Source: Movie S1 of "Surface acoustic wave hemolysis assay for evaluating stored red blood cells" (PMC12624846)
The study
The authors take red blood cell units donated by six healthy adults and kept refrigerated for up to 42 days, dilute samples 1:10 in PBS, load them into a small PDMS channel (1 mm wide, 80 µm high) on a lithium niobate chip, and film the cells while sound waves act on them. Transducers on both sides of the channel form a standing SAW field (about 19.5 MHz, about 1.2 W, 2 min), which exerts acoustic forces and also heats the fluid. A thermocouple records the temperature.

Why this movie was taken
It is the example run of the acoustic assay; a separate movie shows electrical heating without sound. Single panel, label-free brightfield, 10× objective, so grey level is transmitted light and no marker is used. Recorded at 2.5 frames per second; playback is ten times faster than real time. The printed clock runs from 00:00:00 to 00:02:00 (2 min). No scale bar or temperature is shown. Donor and storage day are not stated.

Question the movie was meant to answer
How do the arrangement, appearance and image brightness of the red blood cells change, and when, while the standing SAW is applied and the channel warms?

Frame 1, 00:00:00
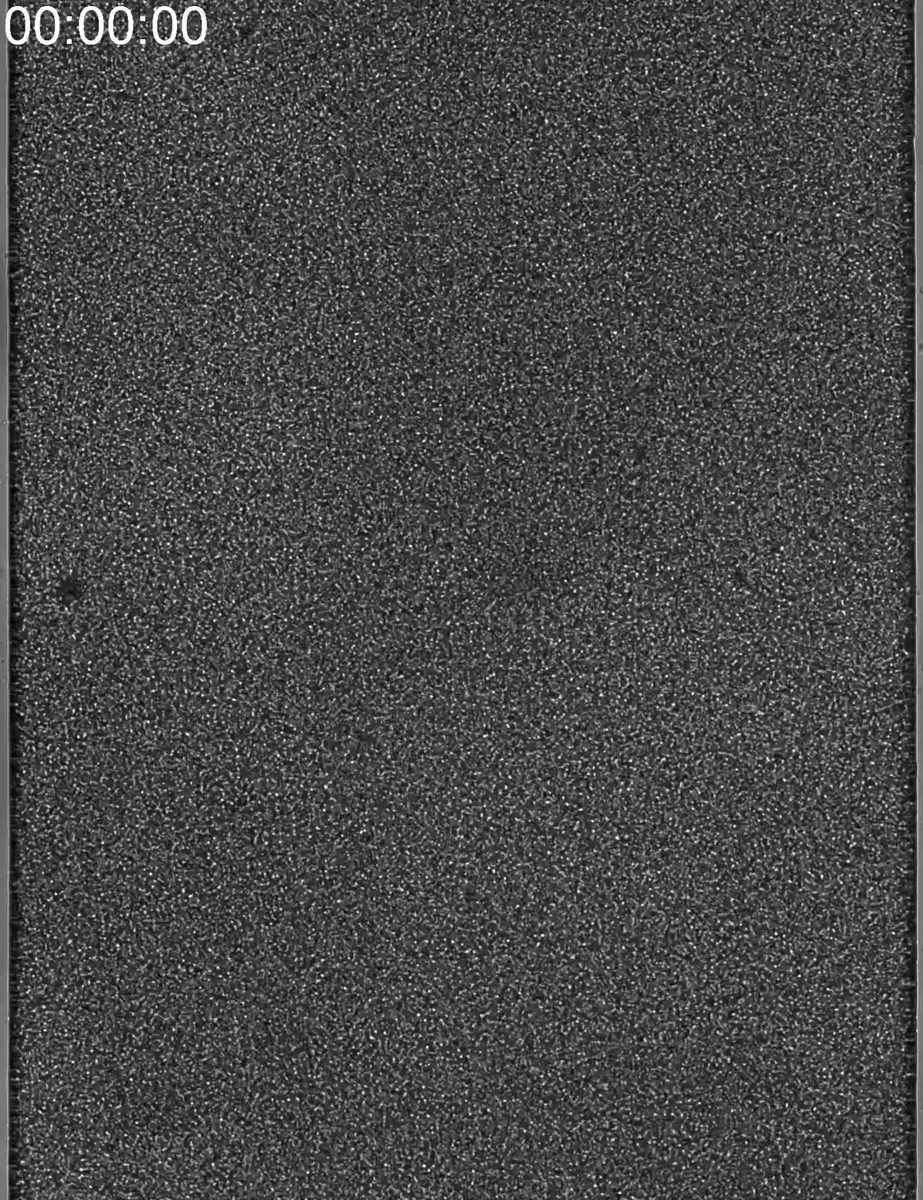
The system is a dense suspension of human red blood cells, which have no nucleus and cannot make new protein. Each is a bag of concentrated haemoglobin inside a lipid bilayer, anchored through band 3, ankyrin and protein 4.1 to a spectrin–actin mesh that lets the cell bend and recover its shape. Cold storage is known to deplete ATP, oxidise proteins and shed membrane, leaving stiffer, more fragile cells. Red cells are denser and less compressible than saline, so a standing wave should push them to its pressure nodes, probably about 100 µm apart at this frequency. Warming then tests the membrane and skeleton: in other work, spectrin denatures near 49–50 °C, its network becomes chaotic and only about 1% of cells remain discs (PMC6526551).

At the clock's zero the cells show no sign of acoustic ordering. They fill the channel almost evenly from wall to wall as bright dots and short rods, probably cells lying at different tilts, with no bands or cleared lanes. Because haemoglobin-filled cells refract and absorb light, this grainy, rather dark field suggests that most still hold their haemoglobin. Brightness alone cannot report its loss, because regrouping and shape change also alter transmission, and haemoglobin that leaks out stays in the light path. Single-cell shape and storage damage cannot be judged while the cells overlap like this.

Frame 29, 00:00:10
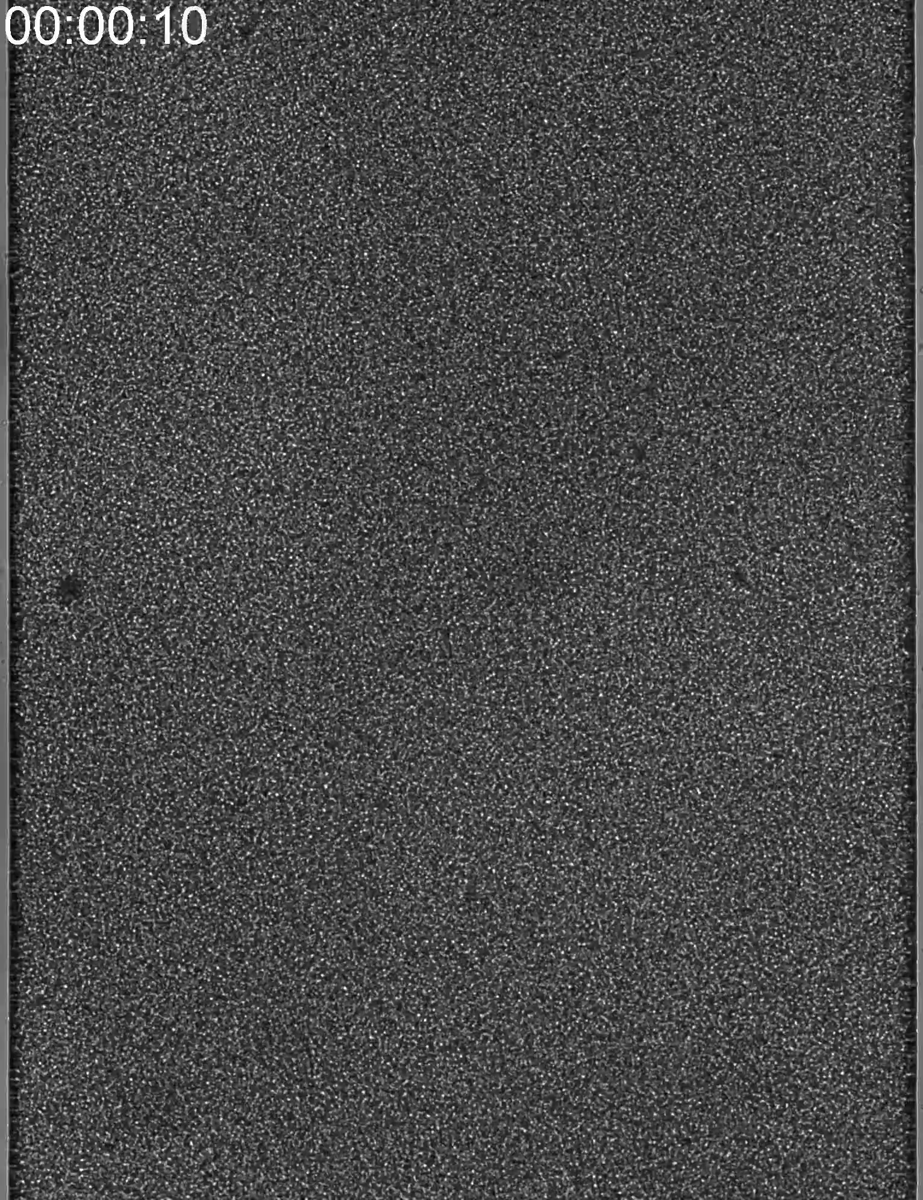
The red cells stay dispersed through these first 10 seconds, with no sign that acoustic force is gathering them. They still fill the channel from wall to wall, without nodal lines or cleared lanes, and overall transmission is essentially unchanged, so there is no evidence of widespread haemoglobin loss.

The cells' grain may be slightly finer, with fewer short rods and more separate dots. If real, this more likely reflects cells settling or tilting than a change in membrane shape. Red cells typically sink about a micrometre per second in saline, so 10 seconds would move them only partway down an 80 µm channel; a small focus shift could look the same.

In other standing-SAW devices, red cells often line up within seconds of power-on. The delay here suggests that the sound is not yet on or that its force is still too weak to overcome drag. These frames cannot separate those options, so this interval serves best as a baseline.

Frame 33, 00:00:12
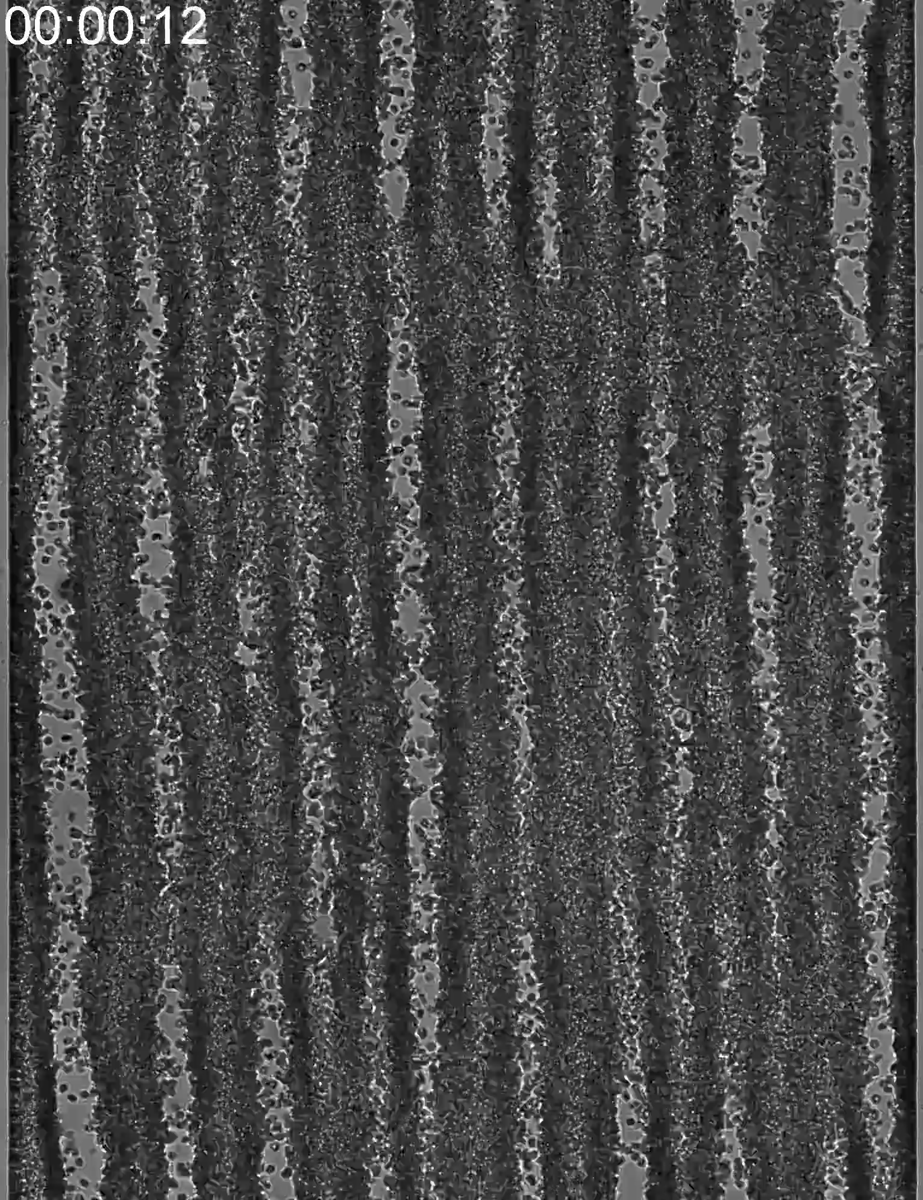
The red cells are now being swept sideways by acoustic force, and very quickly. They stay evenly dispersed until clock 12, then within one 0.4-second frame step they crowd into dark bands along the channel, leaving lanes of nearly cell-free saline. Clearing a typical lane needs about 15–20 µm of movement, so at least roughly 40 µm/s. This abruptness favours sound just switched on over a slow build-up of force, settling the earlier ambiguity.

The clearest lanes lie roughly 110 µm apart, near the expected half wavelength, so the bands probably mark pressure nodes. Fainter lanes between them, and breaks along their length, suggest uneven forces or cells caught at different heights; acoustic streaming may contribute.

The lanes brighten because cells left them, not because haemoglobin leaked out: stragglers still stand out as dark, discrete bodies. Widespread heat damage is unlikely so soon, though squeezing or reorientation within the bands cannot be resolved.

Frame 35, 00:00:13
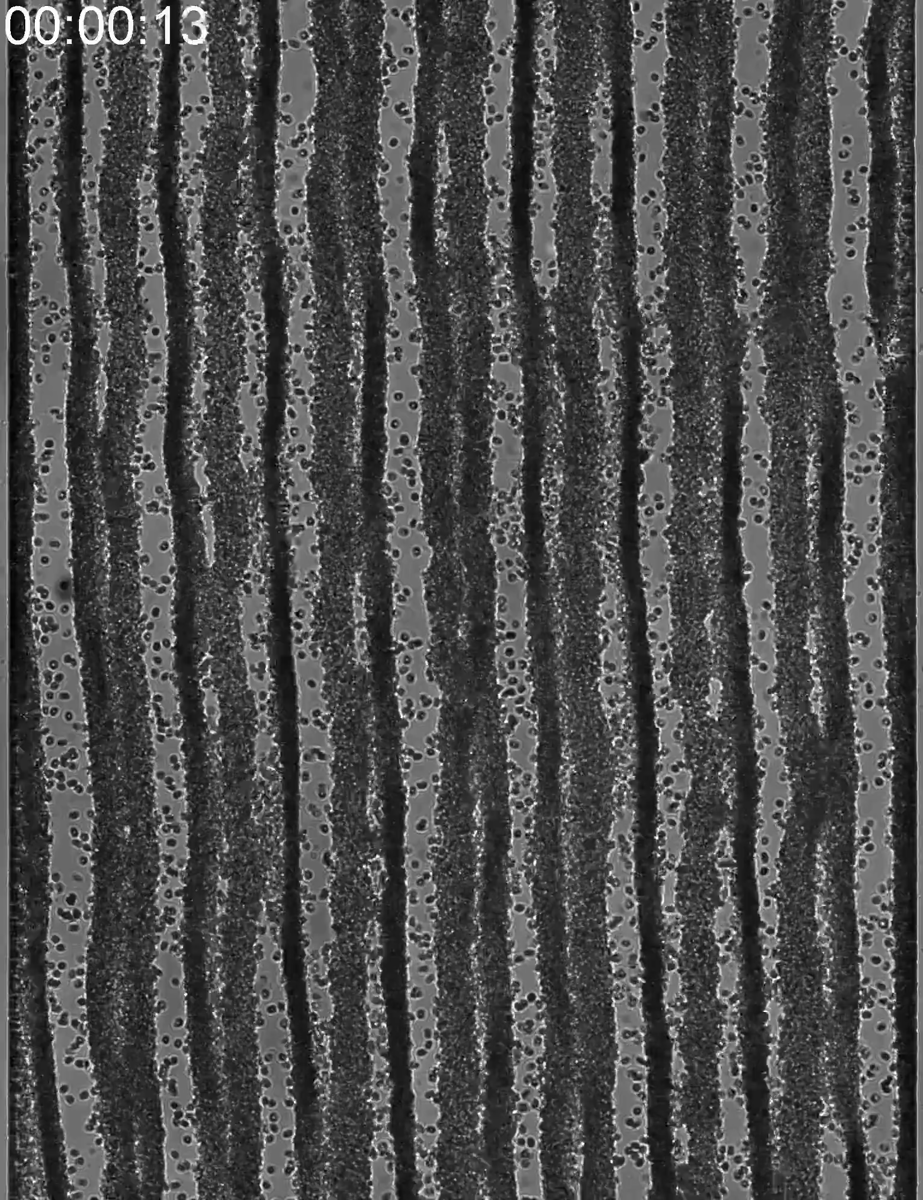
The sound field is now packing the red cells into dense columns, and most of this happens in the first 0.4 seconds. The lanes widen and join along nearly the whole channel by then; the next step mainly sharpens their edges and darkens the bands, as expected when cells near positions where lateral force vanishes and crowding resists further packing.

Two kinds of band now stand out. Narrow, very dark ones recur about every 115 µm and are probably cells stacked through the channel depth at pressure nodes, their haemoglobin absorption and scattering adding up. Broader, grainier bands lie between many of them, so the fainter secondary lanes were not simply random unevenness. These bands may hold cells at another height, trapped by the vertical field or streaming, but this view cannot show depth.

Many single cells remain in the lanes, probably settled on the floor, where wall drag or adhesion holds them. They are still dark and intact-looking, so the brighter lanes again report cell displacement, with no sign of lysis.

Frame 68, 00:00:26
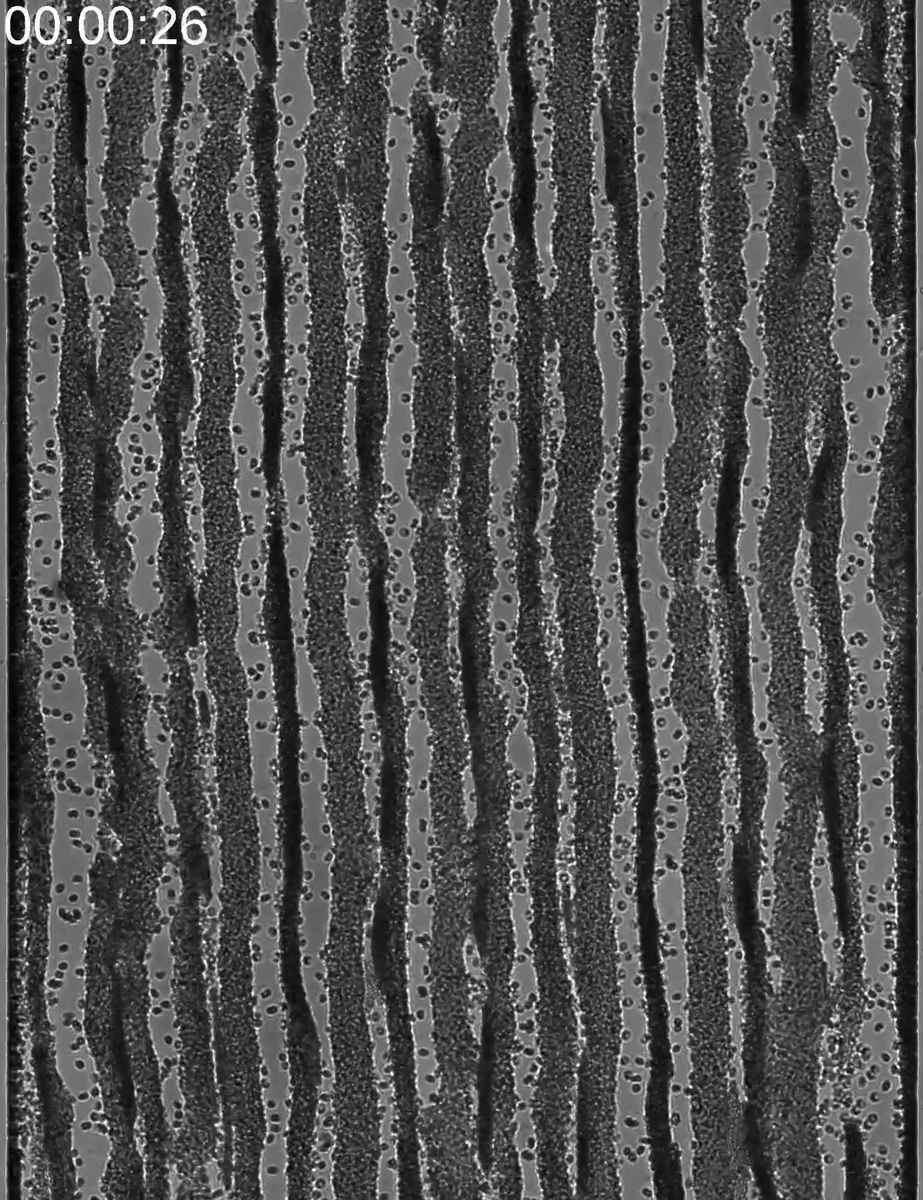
The red cells have stopped streaming into bands and are now rearranging within them, slowly and still under acoustic force. In the first two seconds or so, several broad bands split into a compact grainy strip beside a darker column, making the alternation more regular. Over the next ten seconds the bands bend, their edges become scalloped, and some continuous dark columns break into shorter segments, with cell bridges across lanes near one side wall.

This suggests that the nodal lines are not uniform along their length. Uneven axial forces, attraction between cells by scattered sound, or streaming could gather stacked cells into clumps. Warming may contribute by lowering fluid viscosity, but no temperature is shown.

Many lane cells barely move while the bands beside them shift, which supports floor contact or adhesion. They remain dark and discrete and the lanes have not brightened further, so there is no sign of widespread haemoglobin loss. The thinning of dark columns reflects cell redistribution.

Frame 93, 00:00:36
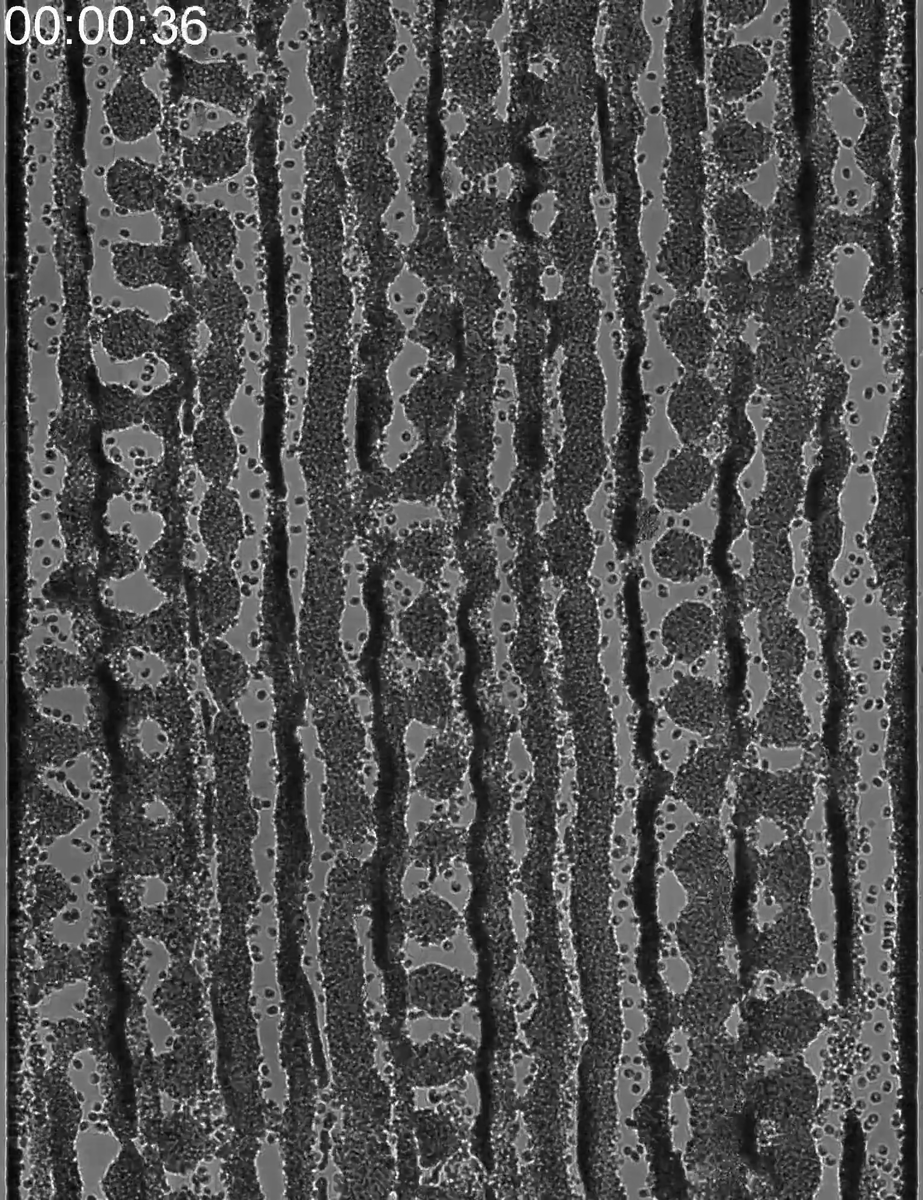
Acoustic force is now gathering the red cells along the channel as well as across it. The grainy bands' scalloped edges deepen steadily through the whole ten seconds, and the axial rhythm grows to about two and a half times its starting strength without levelling off. By about clock 31–33 many bands have pinched into rounded clumps, and more follow. Elsewhere cells bridge the lanes in ladder-like patterns, while several central bands stay nearly straight.

The clumps repeat roughly every 82 µm, judged from the channel width, and nearby dark columns bend with a similar rhythm. Such regularity argues against merely random unevenness. It is close to the sound wavelength in saline (about 77 µm), suggesting an axial wave component or attraction between cells through scattered sound. The channel is also about 80 µm high, so streaming rolls remain possible. Warming could shift this balance, but that is a guess.

Most isolated lane cells still look like elongated profiles or discs with pale centres, so there is no sign yet of a shape change. The new gaps match the older lanes in brightness, so cells have moved rather than visibly lost haemoglobin.

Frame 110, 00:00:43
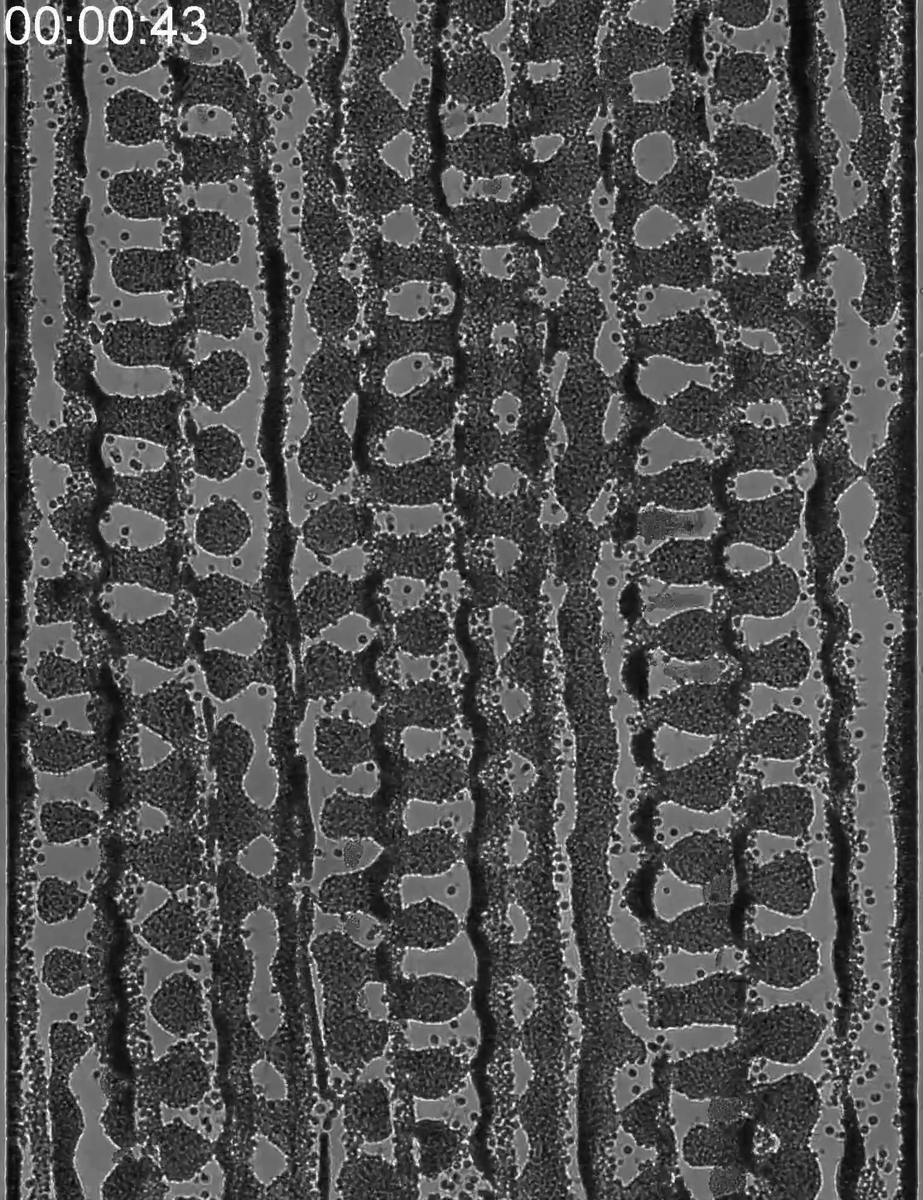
The red cells are now changing shape, probably rounding up, just as axial forces reorganise them across most of the channel. Within about two seconds, over clock 38–40, isolated lane cells turn from elongated profiles and pale-centred discs into compact, uniformly dark, nearly circular bodies. Their typical short-to-long axis ratio rises from about 0.7 to 0.9. The long axis shrinks by about a tenth while the short axis hardly changes, so most are not simply turning face-on. The walls do not shift in focus at that moment. This fits discs losing their dimple, perhaps as heat weakens the spectrin skeleton, though temperature is not shown and acoustic stress could contribute.

Bands that were still straight at clock 36 meanwhile become clumps and ladder rungs, quickest over about clock 37–40. Spacing stays near 82 µm, and clumps in many neighbouring bands are staggered, suggesting a two-dimensional lattice of traps, although streaming rolls could produce one too. About half the isolated lane cells join clump edges in the same seconds, so rounding may have loosened their hold on the floor.

One dark column, right of centre, breaks into beads at the same rhythm. Blurred, grainy cell patches beside it support the idea that cells occupy different heights. Cleared gaps have not brightened, so widespread haemoglobin loss is not evident.

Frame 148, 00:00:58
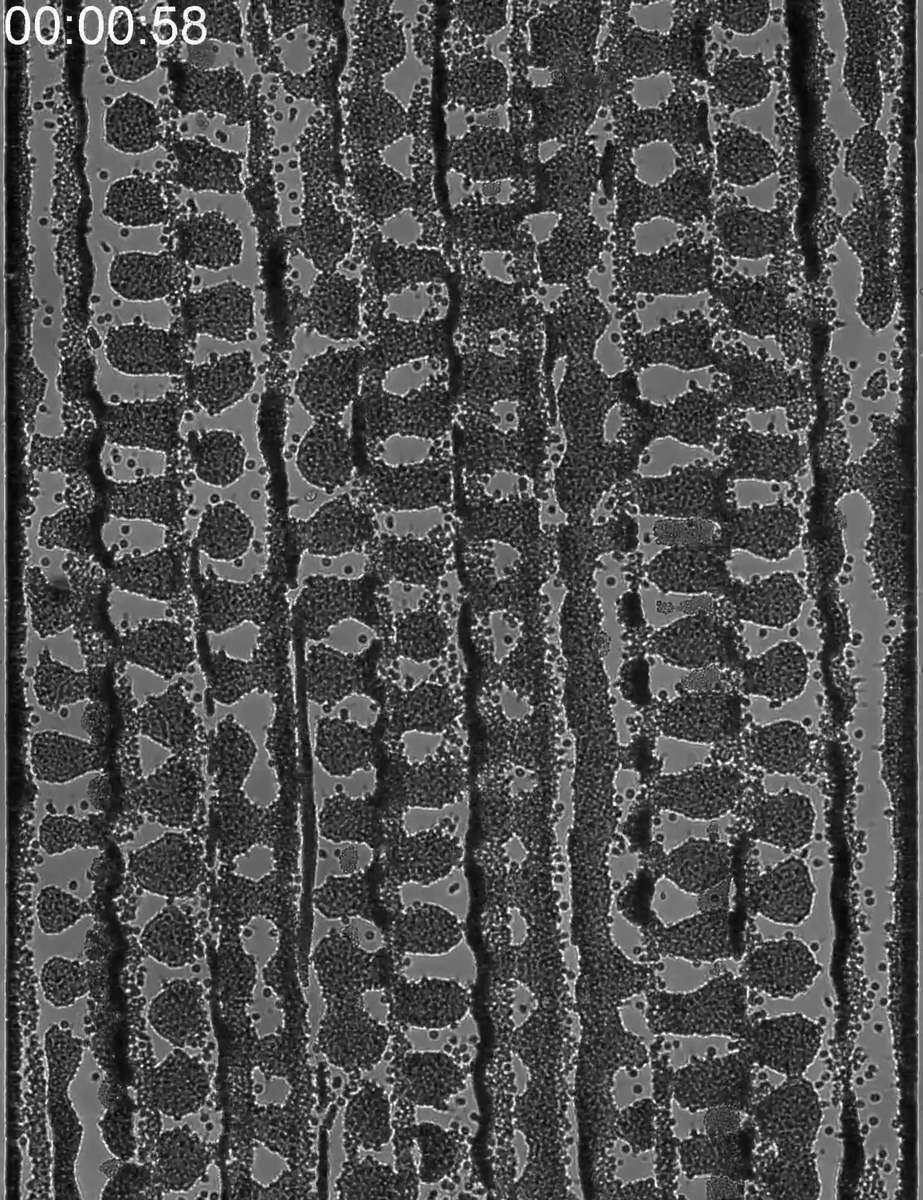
The red cells have largely reached balance in the acoustic traps: most clumps and rungs persist with about the same 82 µm spacing, and only local exchange continues. The clumps also creep together along the channel by about 3–8 µm relative to the walls, slowing until they stop at about clock 52. This looks like settling into final trap positions, although a slight shift in the field or weak residual flow could also do it.

Dark stacks keep losing ground. The long column left of centre shortens and thins, and some beads right of centre shrink, so stacked cells are probably spreading into neighbouring layers. Blurred patches between the rungs become compact, grainy rafts, and similar rafts appear in other gaps. Their overlap with some sharp clumps strengthens the case for a second height, perhaps near the ceiling, with its own traps offset along the channel.

Near the opposite side wall, a connecting strand breaks into loose cells and small groups. The few remaining singles stay dark, compact and nearly circular, with no further change in width, so the rounding lasts rather than being a brief tilt. The gaps do not brighten, so if the channel is warming it has not yet caused visible widespread haemoglobin loss.

